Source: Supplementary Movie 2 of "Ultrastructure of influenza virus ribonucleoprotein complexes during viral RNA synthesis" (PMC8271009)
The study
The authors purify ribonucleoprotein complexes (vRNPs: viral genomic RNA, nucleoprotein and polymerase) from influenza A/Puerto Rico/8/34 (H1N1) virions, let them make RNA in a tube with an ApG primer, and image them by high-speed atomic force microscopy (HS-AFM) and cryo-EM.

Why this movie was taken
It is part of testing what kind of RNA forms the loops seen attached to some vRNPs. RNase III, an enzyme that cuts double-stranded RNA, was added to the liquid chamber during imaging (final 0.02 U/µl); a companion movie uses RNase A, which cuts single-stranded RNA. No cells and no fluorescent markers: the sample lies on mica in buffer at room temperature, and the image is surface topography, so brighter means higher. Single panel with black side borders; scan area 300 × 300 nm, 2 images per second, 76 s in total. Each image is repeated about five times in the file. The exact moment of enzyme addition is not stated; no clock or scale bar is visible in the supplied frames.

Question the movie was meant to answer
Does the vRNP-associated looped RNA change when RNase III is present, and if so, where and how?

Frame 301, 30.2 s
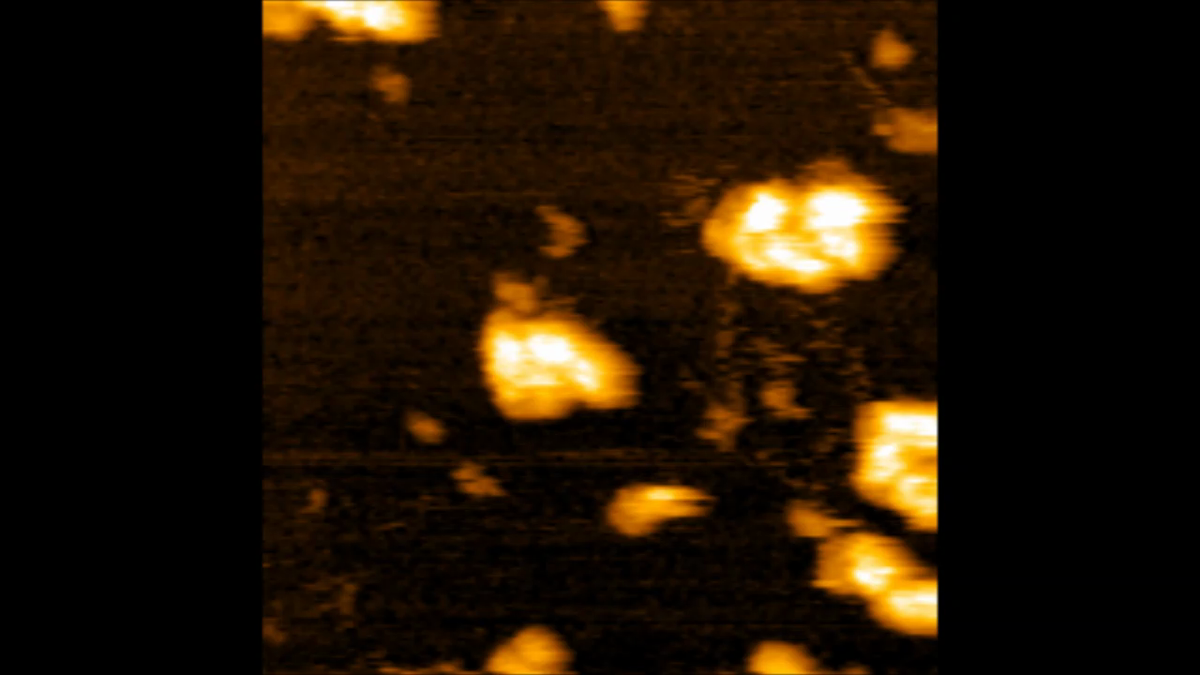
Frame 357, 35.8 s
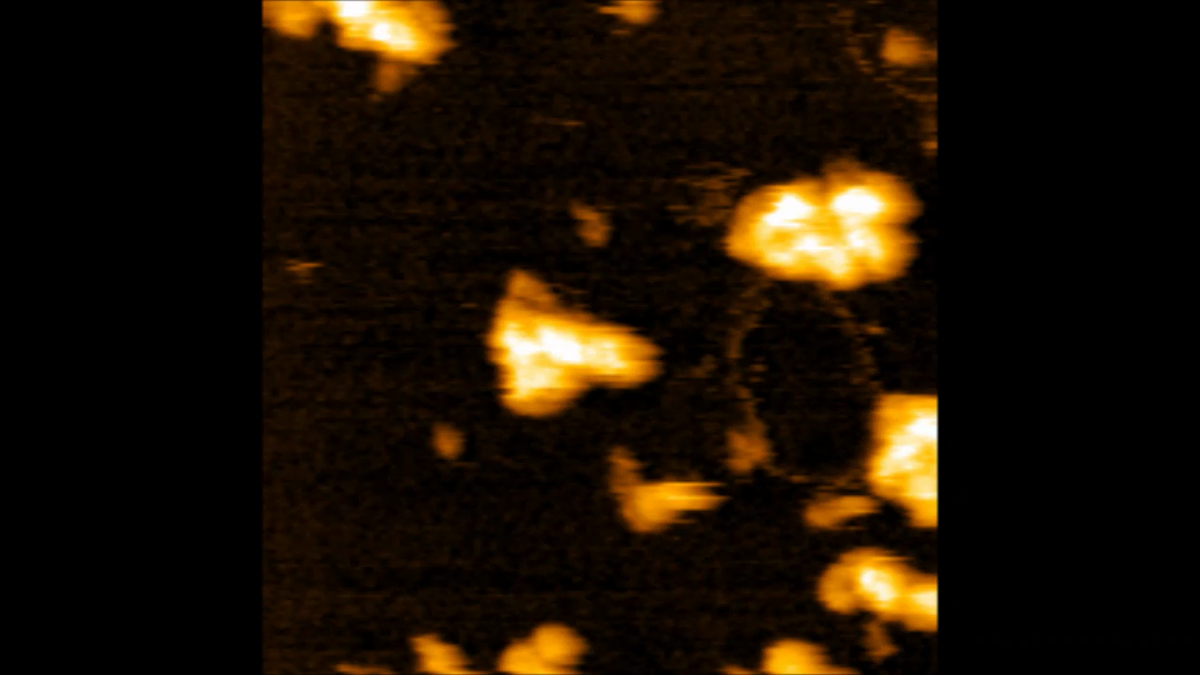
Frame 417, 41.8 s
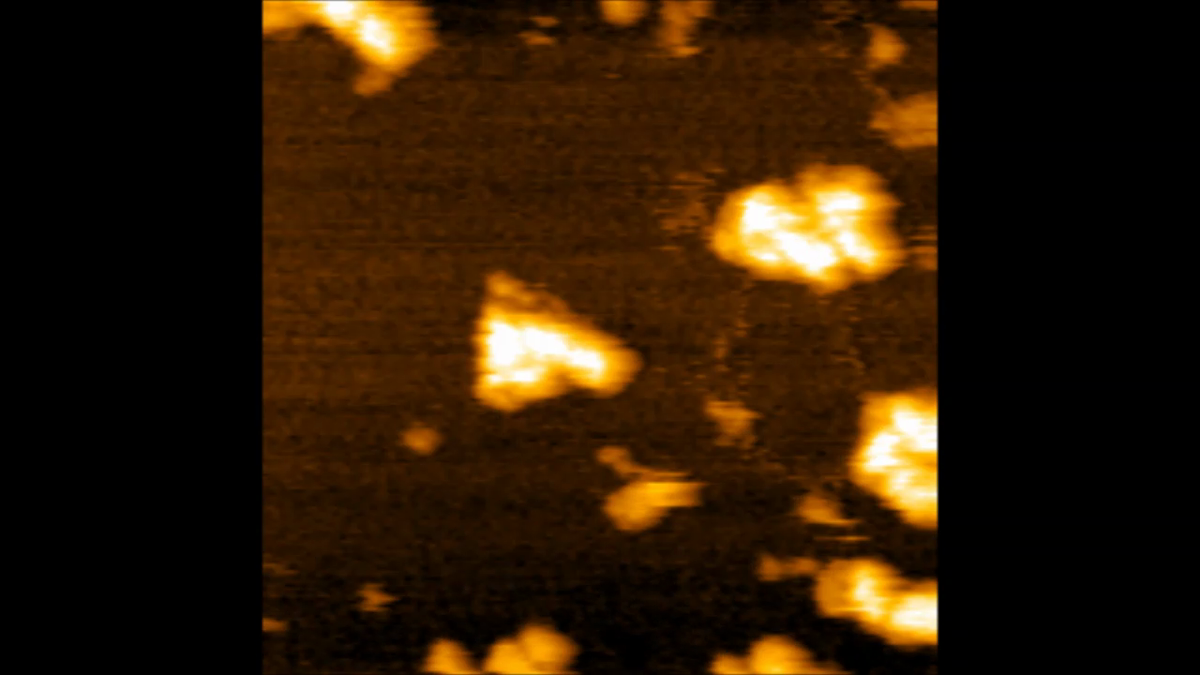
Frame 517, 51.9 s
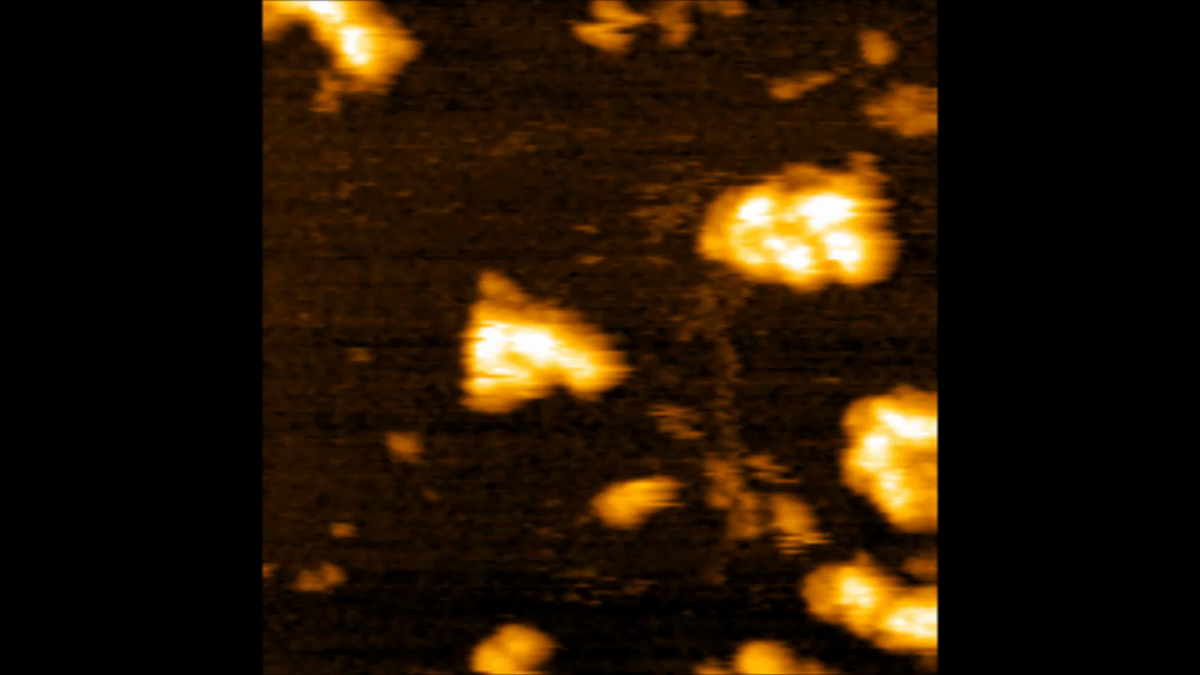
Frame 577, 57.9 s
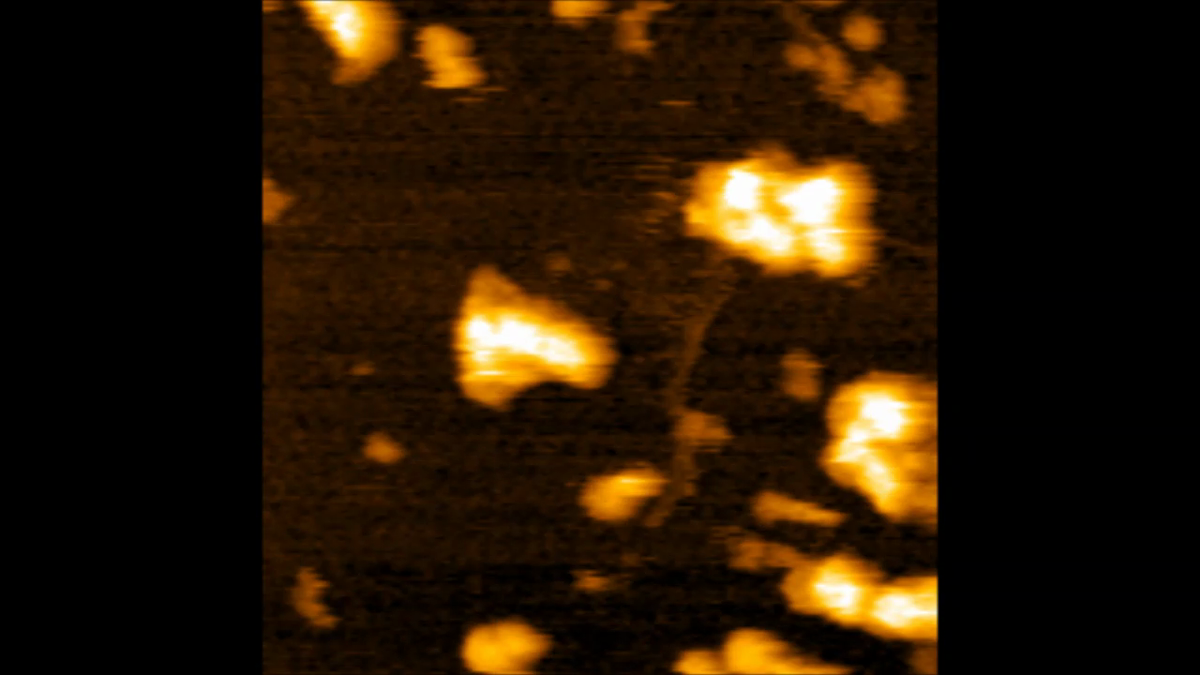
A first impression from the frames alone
The RNA loop opens within one scan interval, next to a particle that had been on that arm for about 10 s. Seen: the outline is still closed at 45.5-45.7 s. By 46.2 s the left arm ends just short of where the upper particle sat. By 47.8 s the rest is a strand of about 145 nm held only by the right arm. A similar particle had been on or against this arm since about 35 s, and RNA continued past it throughout. Established: RNase III cuts double-stranded RNA and can bind it without cutting. Inference: the loop is double-stranded at this point, and binding and cutting may be separate steps, with a long idle stay before one fast cut. The particle's identity is unknown, and breakage by the tip is possible.

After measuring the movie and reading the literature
A viral RNA loop breaks beside waiting particles
In one recorded event, a loop of influenza RNA stayed closed for 10 seconds with an unidentified, protein-sized particle on one arm, then broke open near it within half a second, although the paper says the enzyme cuts at once on binding.

What cannot be settled comes first: this is 1 break of 1 loop in 1 RNase III movie. There is no inactive-enzyme movie, no logged addition time and no label on the particles. A loop in the RNase A movie also opened, after a tip streak. Cause and mechanism are therefore untested.

The opening itself is real. The loop, about 220 nm long, hangs below a deformed ribonucleoprotein. It is closed at 45.5 s; at 46.0 s, one image later, the lower left arm is missing. Thin RNA flickers here (9 of 92 earlier images drop out), but this time two pieces remain: a left stub clearly visible for about 45 nm and a freed strand of about 130-150 nm, seen side by side later. The loop broke along its arm; it did not simply detach from the vRNP.

Within tight circles, the particle sites were empty in 56 of 56 images up to 27.5 s. With a wider circle the arm was occupied with gaps from 28.5 to 34.0 s and then in 21 of 21 images from 35.5 to 45.5 s; controls, run only with the tight circle, scored 0-1 of 36. The occupant moved 14-17 nm at 40.5 s, so it slid or was exchanged. A second particle lay lower on the arm at 45.0-45.5 s. RNA continued past both.

The source paper shows this loop in Fig. 4b and writes that binding is followed immediately by digestion. Its own panels show an arrowed particle on a closed loop at 31.0 s and the open strand at 47.5 s. If those particles are the enzyme, 'immediately' does not describe this event, unless the newcomer made the cut.

A wait would be ordinary. In bulk, E. coli RNase III hydrolyses a model substrate at 2.7 per min, about 22 s on average, and product release is slower still. Cas9 under HS-AFM holds DNA for 0.4-29.2 s before release. What is seen at 46.0 s is separation; hydrolysis is invisible and may have come earlier.

Against the enzyme reading: similar particles are abundant from the first images, occupancy was broken before 35.5 s, and loops can open without RNase III. For it: no scan disturbance at the break and its position beside the particles. A second shortening near 59 s is by eye only; my attempt to measure it failed.

Verdict: a confirmed break, already in the source paper; what remains new is one measured wait, a modest caution about its wording. Dwell times across the authors' five or more experiments, with an inactive enzyme, would settle it.

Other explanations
1. The newcomer cut: a second particle is on the arm only at 45.0-45.5 s, so a cut within about 1 s of arrival would fit the paper's 'immediately'. For: timing. Against: the clear stub ends above the upper particle, not at the lower one. About 0.25, inside the enzymatic reading.
2. Cut early, released late: the resident particle held already cut ends. For: product release is rate-limiting for this enzyme; Cas9 under HS-AFM waits 0.4-29.2 s before DNA release. Nothing in these images tells it from rival-free late cutting. About 0.25, inside the enzymatic reading.
3. Tip breakage or pulling. For: the RNase A loop opened after a tip streak. Against: no streak or row jump here. About 0.2.
4. Bystander particle (nucleoprotein, carrier protein, inactive enzyme). For: many free particles from the start, gaps and shift in occupancy. Against: tight sites 19/36 and 11/36 versus 0-1/36 at controls. About 0.25, overlapping 1 and 3.
5. Imaging dropout. For: 9 of 92 earlier dropouts. Against: stub and strand are seen separately and the arm does not return as a closed loop in the images viewed. Under 0.03.

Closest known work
Nearest: PMC8271009 (opened, source): the same event and digestion are shown and attributed to RNase III, with 'immediately'; left over is only the measured wait in this one movie. 
PMC12548412 (opened, same group): RNase III digesting a loop from infected cells, between 396 and 397 s; same kind of sudden cut; no particle dwell in the passages read. 
PMC4858673 (opened): E. coli RNase III in bulk, hydrolysis 2.7 per min, product release rate-limiting; predicts waits of this size, no imaging. 
PMC5681550 (opened): HS-AFM of Cas9, 0.4-29.2 s before cleaved DNA is released; same kind of measurement, different enzyme. 
PMC8277814 (opened): single-molecule dwell times of Dicer-2 on dsRNA; ATP-driven, fluorescence. 
Search hits not opened: PMC9291653, PMC7725608.

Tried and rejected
The closed-path tracer works on the lower left arm to 47 s, then follows the freed strand and particles; later values were not used. A threshold test for RNA beyond the particle on the freed strand failed because other blobs enter the window, so the second shortening is unmeasured. Strict particle segmentation loses the particle when it merges with neighbours; site occupancy was used instead, but its wide-circle version lacks a size-matched control. The RNase A movie was rejected as a clean no-break control: its loop opens too, next to a tip streak and a bulky particle. The row-jump check finds no glitch at the break and does flag RNase A image 36 (31 against a median of 8). Movie 4 was left unviewed for lack of calls.

